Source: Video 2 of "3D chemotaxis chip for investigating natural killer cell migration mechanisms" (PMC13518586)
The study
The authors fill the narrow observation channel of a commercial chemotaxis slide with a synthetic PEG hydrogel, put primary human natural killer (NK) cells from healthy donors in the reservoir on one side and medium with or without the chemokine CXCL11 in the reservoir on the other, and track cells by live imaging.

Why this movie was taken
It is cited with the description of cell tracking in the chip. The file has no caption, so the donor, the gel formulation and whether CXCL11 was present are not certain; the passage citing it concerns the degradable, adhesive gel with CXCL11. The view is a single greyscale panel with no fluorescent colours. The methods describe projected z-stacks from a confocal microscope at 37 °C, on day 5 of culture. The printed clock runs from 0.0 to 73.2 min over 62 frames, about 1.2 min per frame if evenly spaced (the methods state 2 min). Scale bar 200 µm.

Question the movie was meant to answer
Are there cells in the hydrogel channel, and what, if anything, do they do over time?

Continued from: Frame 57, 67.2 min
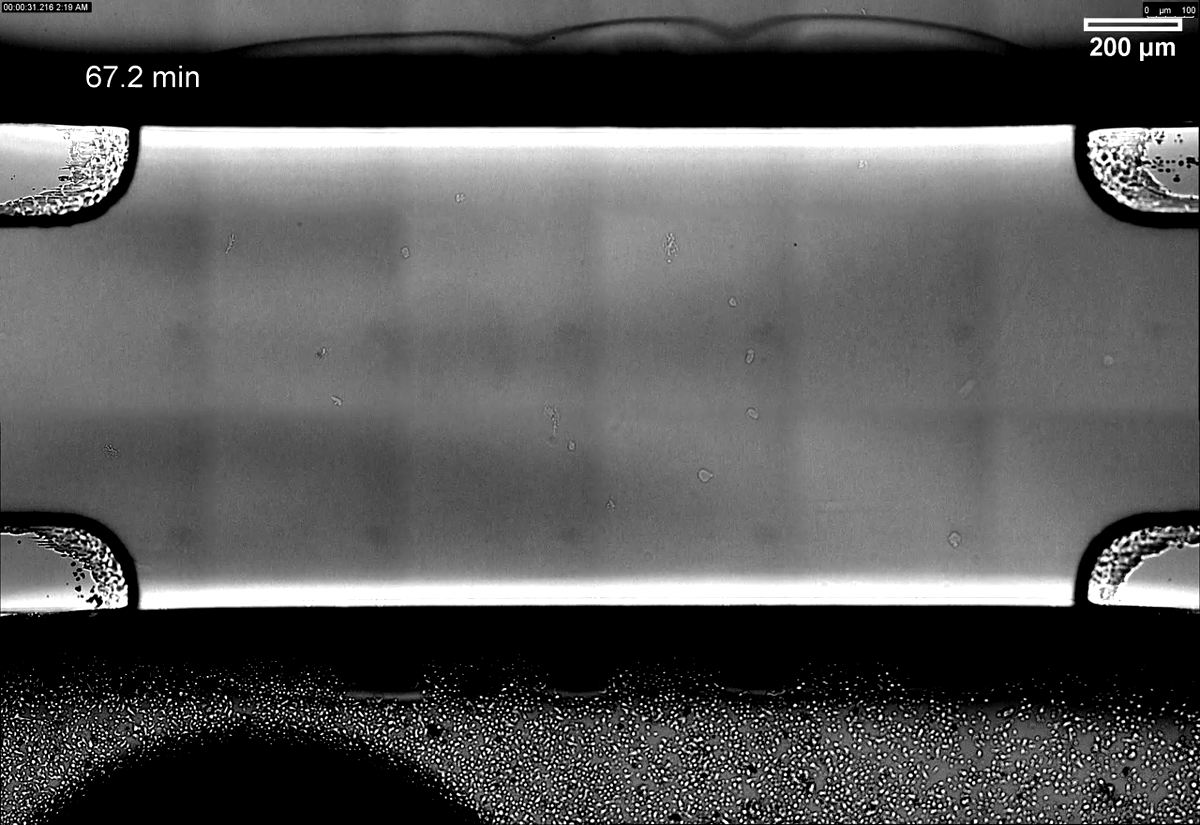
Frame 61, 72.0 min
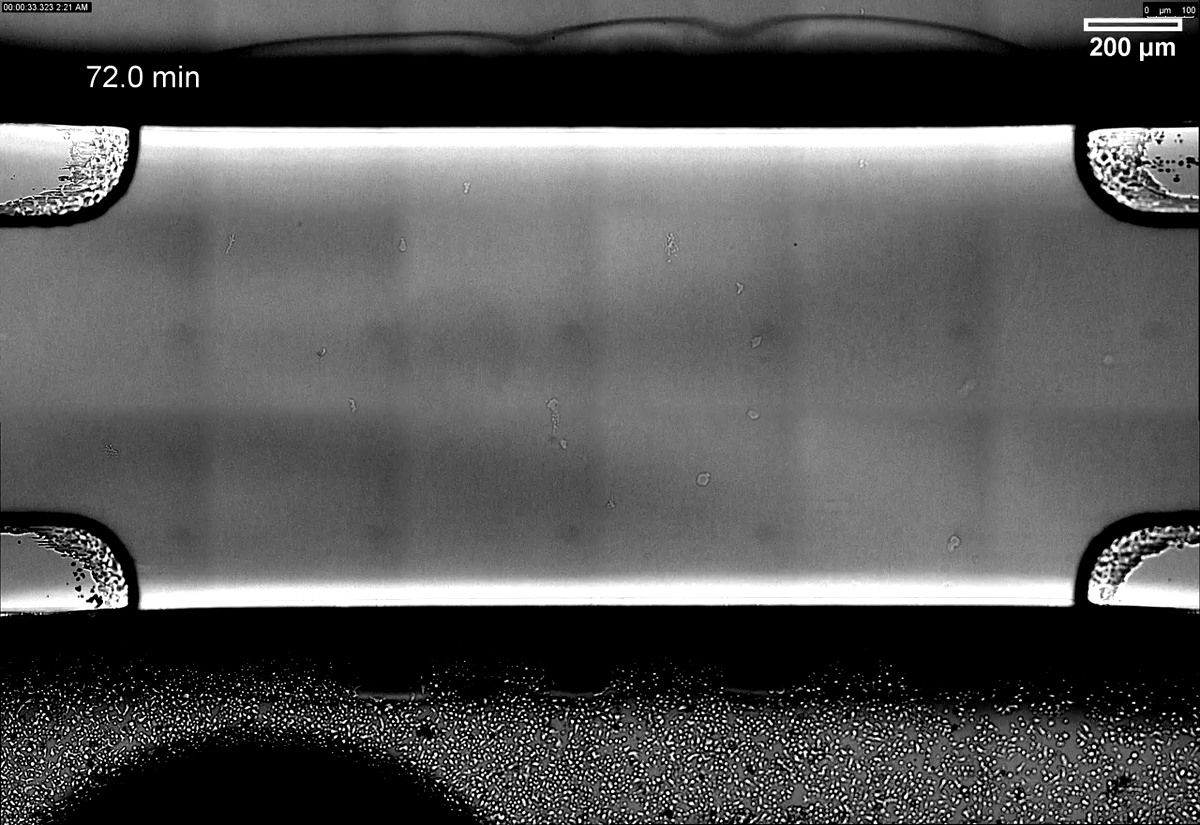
The gel cells continue to crawl and pause, and one reverses course. That mid-gel cell first edges about 10 µm toward the loaded reservoir, then turns and covers roughly 40 µm toward the opposite side in under four minutes by the printed clock, ending forked. Two competing protrusions could explain the fork, probably as the cell chooses a new front, though no actin is visible.

Its neighbour also advances about 35 µm that way while changing shape, and a cell near the opposite edge elongates and moves about 25 µm farther toward that edge. It has now come roughly 240 µm nearer the edge since about 29 min, the longest sustained run toward that side. Another cell instead goes about 35 µm mainly along the channel. This brief lean toward the opposite reservoir fits attraction to CXCL11 if it lies there, but a handful of cells over five minutes by the printed clock (two by the microscope's stamp), one of which had just reversed, cannot separate it from random turning.

Other cells barely travel. The repeatedly rounding cell near the loaded side turns irregular almost in place, pausing its slow advance toward that reservoir. No entry from the loaded reservoir is seen.

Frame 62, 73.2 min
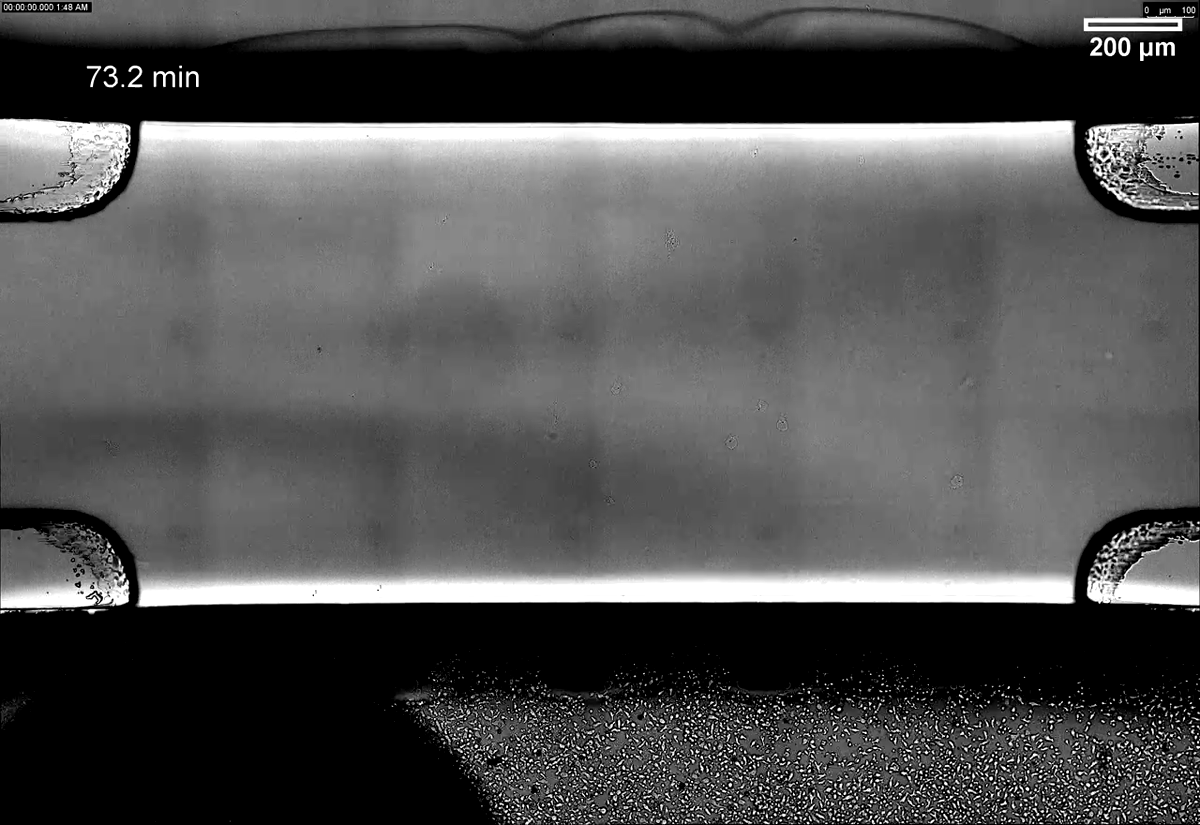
The gel cells did not vanish in this last minute: this image is the first one shown again. The microscope's stamp jumps from 2:21 AM back to zero at 1:48 AM, the gel cells lie exactly where they lay at 0.0 min, and the shadow again hides many reservoir cells. The small dark specks near the loaded reservoir's edge are not new cells but tracking labels, each a dot with the numeral 1; in the closer view of this field (Video S1) such labels sit on the cells. Nothing here bears on death, exit or entry.

The stamps run forward through every earlier image, so the headings stand. They advance about 30 s per image, with two longer pauses, and total 33 min rather than 72, so speeds based on the printed clock are probably about twofold too low. For comparison, human NK cells in collagen average about 3 µm/min and reach 9 (PMC6650390), so the faster estimates would be unusually quick.

Up to 72 minutes on the printed clock, the movie shows cells inside the gel crawling, pausing, reshaping, pairing and turning with mixed headings. That supports active, probably amoeboid searching, but does not demonstrate chemotaxis or entry from the reservoir.

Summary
Natural killer cells are blood lymphocytes that usually crawl in an amoeboid way: actin pushes the front out and myosin contraction brings up the rear. Here one reservoir holds a dense cell carpet throughout, and about eleven motile cells lie in the gel among a few fixed bodies. Some are already outlined at 0 min; the rest become clear by 9.6 min, probably because focus improved. Several crawl in every interval to 72.0 min, alternating rounding, elongation and turning, and some meet, pair and part. Net headings split: two cells end about 130–180 µm nearer the opposite reservoir, while one ends about 125 µm nearer the loaded one and several others 30–75 µm nearer it. The microscope's stamps run forward from 1:48 to 2:21 AM and suggest the printed clock overstates time about 2.2-fold, so typical net speeds of 3–7 µm/min could be about 7–15. The 73.2 min image is the first image shown again with tracking labels, so it is not a later state.

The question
The movie answers this partly. Cells are clearly present in the channel and many are motile: compare 19.2, 48.0 and 67.2 min, where cell bodies change position and shape while fixed gel marks stay put. They crawl, pause, round up, re-elongate, turn, meet and separate. The movie does not show how they got there: no cell is seen entering from the loaded reservoir, and the dark band would hide entry. Nor is an exit seen, although one cell is lost in the glare of the opposite edge at about 42 min and a crawling body wanders in and out of the dark band beyond that edge. It does not demonstrate chemotaxis either, because headings are mixed, few cells are followed, and the presence and side of CXCL11 are uncertain. The first and last frames should not be used to judge change.

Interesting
1. The crawlers may follow existing space. Several µm/min seems fast for cells that must digest a fine mesh; human NK cells average about 3 µm/min even in fibrillar collagen (PMC6650390). They may use gaps or the gel–slide interface. This is a tentative reading. Fluorescent gel, z-resolved tracking and a protease inhibitor would test it: speed should persist under inhibition if gaps suffice.

2. Slow and fast crawling coexist. One cell near the loaded reservoir cycles between round and elongated or irregular, yet inches almost straight toward that reservoir, about 125 µm by 72.0 min; others cover 350–500 µm on winding paths and end only about 140 µm away. I am confident of the tracks, not the cause. The slow cell may grip less, push through denser gel or be guided. Actin and myosin reporters, with varied adhesive ligand, would separate these.

3. Gel cells form temporary partnerships. Two meet at about 25 min, travel together about 140 µm and part at about 52 min; another pair stays close from about 8 to 50 min. Moving in step favours real contact over overlap, but adhesion is unproven. Other crawlers linger at fixed dark or granular bodies and then leave, which could be inspection, adhesion or obstruction. Membrane dyes, a viability dye and embedded inert beads would help.

